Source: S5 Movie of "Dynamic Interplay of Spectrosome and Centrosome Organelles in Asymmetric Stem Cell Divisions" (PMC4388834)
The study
The authors film male germline stem cells (GSCs) in the Drosophila testis, where GSCs surround a cluster of hub cells, and track two organelles, the centrosome and the spectrosome, in wild type and in mutants lacking one of them.

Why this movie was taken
It is the representative hts-mutant GSC (spectrosome knocked out); S4 Movie shows the hts-mut/+ control. The paper labels centrosomes with Sas-6-mCherry, so the bright dots in this single greyscale panel are presumably that marker; the caption does not name it, and whether a tubulin-GFP signal is also shown is unsure. Magenta asterisk: hub cells. Yellow dashed line: GSC or gonialblast (differentiating daughter) boundary. Orange arrowhead: apical centrosome (hub side). Blue arrowhead: basal centrosome. The marks are on the first frame but not on the last, and some frames repeat. The clock reads 52 min at the last frame; the paper's shorter recordings used 1 to 2 min intervals. Z-stacks were overlaid and contrast enhanced. No scale bar is visible.

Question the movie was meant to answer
Where are the two centrosomes of this GSC relative to the hub, and how, if at all, do their positions change over time?

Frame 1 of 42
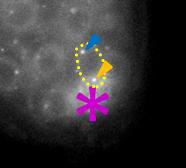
A male germline stem cell (GSC) sits against the hub, the somatic cluster that supplies its self-renewal signals. In wild-type GSCs, other work shows that the mother centrosome usually stays at the hub-facing cortex, held at the adherens junctions with the hub, while the daughter centrosome migrates to the far side [PMC7881172]. The spindle is thus oriented before mitosis: one daughter keeps hub contact, and the other is displaced and becomes a gonialblast. GSCs also carry a spectrosome, a cytoskeletal organelle rich in spectrin and the adducin-like protein Hts. Because hts loss removes it, this movie tests whether centrosomes can take up and hold their positions without it.

This mutant GSC already has two well-separated centrosomes, presumably marked by Sas-6-mCherry. The apical one lies just inside the hub contact and the basal one near the opposite end of the cell, so their axis points roughly toward the hub. The rounded darker region between them, like those in neighbouring germ cells, is probably an intact nucleus excluding the diffuse marker. The cell is therefore most likely in interphase, after its centrosomes have separated, although early prophase would look the same. Separation and polarised placement are possible without a spectrosome, at least at this moment. The overlaid z-stack hides differences in depth, and stability cannot be judged from one frame.

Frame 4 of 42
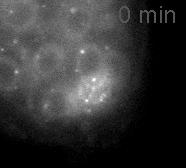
The GSC has not visibly changed. The clock reads 0 min, so this is probably the same starting moment without the annotations, and the unchanged positions of its two centrosomes are not yet evidence of stable anchoring.

The hub is now uncovered: a compact, bright cluster holding several puncta of its own. Hub cells are small, tightly packed and normally non-dividing, and the sharper dots among them are probably their own centrosomes; the fainter ones could be marker aggregates or noise. The hub's diffuse glow may come from unincorporated marker, autofluorescence or another label, so it cannot be read as centrosome material.

The GSC's apical centrosome sits at the edge of this cluster, where the stem cell meets the hub, while the basal one remains across the dark, probably nuclear, region. Because depth is collapsed, an apical dot that drifted toward the hub could later be confused with a hub centrosome. A faint punctum along the GSC's flank could belong to a neighbouring cell.

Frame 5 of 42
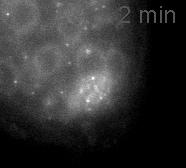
The GSC keeps its apical centrosome at the hub interface while its basal centrosome appears to slide sideways along the far side of the cell. Over these 2 min the apical dot moves no more than the puncta inside the hub do, whereas the basal one shifts by about a sixth of the distance between the two, swinging their axis slightly without turning it away from the hub. One step cannot separate directed movement from jitter, but the difference would fit a tethered apical centrosome and a freer basal one, nudged by microtubule forces or by nuclear movement. If the apical hold persists, it would argue that anchoring does not need the Hts-dependent spectrosome.

The basal dot also looks broader and dimmer, more likely from defocus or motion than from centriole separation. The faint flank punctum is gone from its place; a similar one now lies farther from the GSC, perhaps the same dot, which would favour a neighbouring cell.

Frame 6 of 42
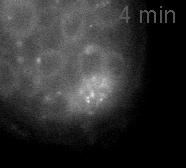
The GSC most likely still has one centrosome at the hub and one on the far side of its nucleus, with no convincing movement of either in these 2 min. The apical dot has faded to a faint point at the same place on the hub edge, and the basal one has spread into a dim patch barely displaced, still across the dark, probably nuclear, region. Puncta in several surrounding cells also fade or vanish while another appears in a neighbouring germ cell, so the tissue has probably shifted in depth; centrosomes would not lose Sas-6 and regain it together across cells.

The basal patch is therefore better read as defocus than as centrosome disassembly or centriole separation, and it does not extend the sideways slide suggested earlier. Within the hub, one punctum now resolves into a close pair, perhaps two centrioles or two neighbouring cells' centrosomes at different depths; duplication in these normally non-dividing cells is unlikely. Apical anchoring without a spectrosome remains plausible but is weakly tested here.

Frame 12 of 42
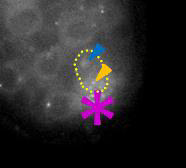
The GSC is probably leaving interphase, because the nucleus that stood out as a dark round shadow until 12 min has largely filled in by 14 min. Nuclei in neighbouring germ cells keep their shadows, so this is not general blurring; a breaking nuclear envelope, letting the diffuse marker mix in, fits best, although a local change in depth is possible on one time point.

On the eve of this change the apical centrosome still sits at the hub, having moved only slightly toward it, while the basal one is a broad patch toward one flank beside the nuclear area, shortening the separation by about a quarter. The annotated view, the same moment, marks both. In wild-type GSCs the hub-side centrosome docks at a Bazooka patch just before mitosis [PMC4391501]; this mutant cell has a centrosome in the corresponding place without a spectrosome.

The basal centrosome was not distinct from about 6 to 10 min and returned blurred, so its path is unknown; movement in depth could explain both the gap and part of the shortening. A punctum close to the apical dot may be its partner centriole or a hub centrosome, so the apical dot's identity rests partly on the authors' mark.

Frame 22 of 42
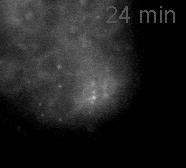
The GSC is now in mitosis, with its two centrosomes lined up as spindle poles along the hub axis. Its nuclear shadow is absent at every time from 16 to 24 min while neighbouring germ cells keep theirs, which makes nuclear envelope breakdown at about 14 to 16 min the likely cause. As this happens the basal centrosome works back outward: it sharpens and moves away from the hub at 16 and 18 min, then holds its place to 22 min. The separation grows by about 40% from 14 min, back to its starting value, as expected while a bipolar spindle forms, although some of the gain may be lost tilt.

The apical centrosome, now a faint spot at the hub edge, strays only slightly and never leaves that side. The cell has thus entered mitosis with a centrosome at the hub, the arrangement that the wild-type orientation checkpoint requires before division [PMC4391501], without a spectrosome.

At 24 min the sharp basal dot is gone. Only a faint smear lies farther out; if that is the same centrosome, the poles have moved apart by about another third within 2 min, which would fit anaphase spindle elongation. A second dot that lay beside the basal one from 18 to 22 min could instead account for it. Crowded hub puncta leave the apical dot's identity less certain, and no spindle label is visible.

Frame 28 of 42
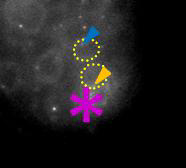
The GSC has divided along its axis to the hub. At 24 min the authors outline one elongated cell with a centrosome at each end, as expected in late anaphase or telophase. By 28 min they outline two rounded cells of similar size: a GSC against the hub and a daughter, presumably the gonialblast, displaced directly away from it. Each inherits one centrosome, the apical one beside the hub and the basal one at the daughter's outer end, with the marked spacing unchanged since 24 min. Spindle elongation was therefore probably finished by then, leaving cytokinesis to partition the cytoplasm. The furrow itself is not resolved, and the daughters may remain joined by a bridge. Neither daughter shows a clear nuclear shadow yet, as expected before their nuclei have reassembled.

The basal centrosome is a sharp dot at 26 min and a short streak at 28 min, with a second dot just beyond it at 26 min that may belong to a neighbour. The apical mark rests on only a faint spot at the hub edge.

The arrangement held through division, so this hts-mutant cell oriented its division without a spectrosome, probably through microtubule attachment at the hub-facing cortex.

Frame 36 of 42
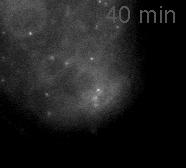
Both daughters return to interphase as their nuclei reassemble. A dark nuclear shadow appears in the GSC by 32 to 34 min, and a fainter one develops in the gonialblast at 34 to 40 min. The two lie one behind the other in line with the hub, which supports an oriented division independently of the drawn outlines. From the loss of the mother cell's nuclear shadow at about 14 to 16 min, the absence lasted roughly 20 min.

The GSC probably keeps its inherited centrosome at the hub, so apical anchoring seems to extend into the next cycle without a spectrosome. Only a faint spot marks its place at 30 min, but a sharp punctum there is traceable from 32 to 40 min and moves little. With hub puncta so close, its identity is likely rather than certain. A faint companion comes and goes too inconsistently to prove duplication.

The gonialblast's centrosome is harder to follow. A spot remains near its outer end at 30 min, next to a second one farther out, but only weak traces follow. A dot at 38 and 40 min lies between the two nuclei, against the gonialblast's and well away from the GSC's. It is therefore more likely a gonialblast centrosome or a neighbour's than a separated second GSC centrosome, but the cell boundary is not resolved and its approach was not seen.

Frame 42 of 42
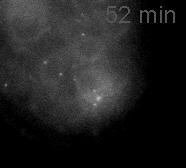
The GSC and gonialblast have settled into interphase, with a round nuclear shadow in each, lined up with the hub. The GSC probably still holds one centrosome at the hub, with no visible sign that it leaves. Its presumed apical dot is traceable at the hub edge to 50 min, wandering only slightly. At 52 min two hub-side puncta could both be it, so only the end point is uncertain.

The dot between the two nuclei persists to 48 min, close against the gonialblast's nucleus, and is at best a faint trace afterwards. Another dot comes and goes at the gonialblast's outer end between 42 and 52 min, near where the basal centrosome was inherited. The two could be the gonialblast's own centrosomes, or one could be the GSC's second centrosome or a neighbour's; no steady migration toward or away from the hub is seen. The dot farther to the side, bright again at 52 min, lies beside the nucleus of a neighbouring germ cell and probably belongs to it.

Overall, this cell kept a centrosome near the hub through division and probably afterwards, while the basal one seemed more variable. That suggests that the Hts-dependent spectrosome is dispensable for apical anchoring, but a single cell cannot establish this.

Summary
Male GSCs divide asymmetrically: one daughter keeps hub contact and self-renewal signals, and the other is displaced and becomes a gonialblast. In wild type, other work shows that an apical centrosome anchored at the hub helps set this axis in advance [PMC7881172].

This hts-mutant GSC, lacking the spectrosome, already has separated apical and basal centrosomes at 0 min. The apical one stays near the hub. The basal one shifts sideways by 2 min, becomes indistinct, and returns closer by 12 to 14 min, although defocus may account for part of this. The nuclear shadow fades at 14 min and is gone by 16 min while neighbours keep theirs, marking probable mitotic entry. The basal centrosome moves back outward, sharp by 18 min and steady to 22 min. At 24 min the outlined cell is elongated with its poles about a third farther apart, as expected in anaphase or telophase, and by 28 min two outlined daughters lie in line with the hub, each with one centrosome. Nuclear shadows return in the GSC by about 34 min and in the gonialblast slightly later.

Afterwards, a probable GSC centrosome remains at the hub edge to 50 min, becoming ambiguous among hub puncta at 52 min. Dots beside and beyond the gonialblast nucleus have uncertain owners.

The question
The movie answers this largely for one division. Before and during mitosis, one centrosome lies beside the hub and the other on the opposite side of the GSC, as frames 1 and 12 show. The apical one wanders little, while the basal one is more variable, with gaps and focus changes hiding part of its path. Frame 28 shows the same polarity inherited: one centrosome beside the hub in the GSC and one at the gonialblast's outer end. Later frames support continued apical retention but do not securely show a new GSC pair or its migration. The heterozygous control GSC (S4 Movie) shows the same order: hub-side and far-side centrosomes, nuclear shadow lost at about 34 to 36 min, an elongated cell at about 46 min and two cells by about 52 min. One cell of each cannot show whether hts loss changes how often or how firmly centrosomes hold position.

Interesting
First, the basal centrosome seems more mobile than the apical one. This could reflect cortical tethering only at the hub, leaving the basal centrosome to microtubule motors or nuclear movement. Confidence is low to moderate because of depth changes; the control's marked centrosomes also lay somewhat closer together before division, so this need not be due to hts loss. Three-dimensional tracking relative to hub and nucleus, with Apc2 or dynein disrupted, would test it.

Second, the timing can be read from the nuclear shadow: about 10 min from its loss to the elongated cell, and roughly 20 min until it returns in the daughters. The marked centrosomes end up about 30 to 40% farther apart than at 0 min, most of the gain arising between 22 and 24 min, on an axis still pointing roughly toward the hub. I am fairly confident of mitotic entry and the oriented division, less so of the exact elongation interval, because the basal spot is faint at 24 min. Imaging tubulin and histone at shorter intervals in many hts-mutant and control GSCs would resolve this. Because the centrosomes were already oriented, the movie does not test the orientation checkpoint, in which spectrosome-localised cyclin A has been implicated [PMC3592921].

Third, the hub contains several puncta, including a close pair, although hub cells normally do not divide. The control hub also holds bright puncta and larger blobs, so they are not peculiar to hts loss. They could be retained centrosomes, neighbouring cells' centrosomes superimposed in depth, or marker aggregates. Confidence is low; Fasciclin III with endogenous Asterless and γ-tubulin staining would distinguish them.

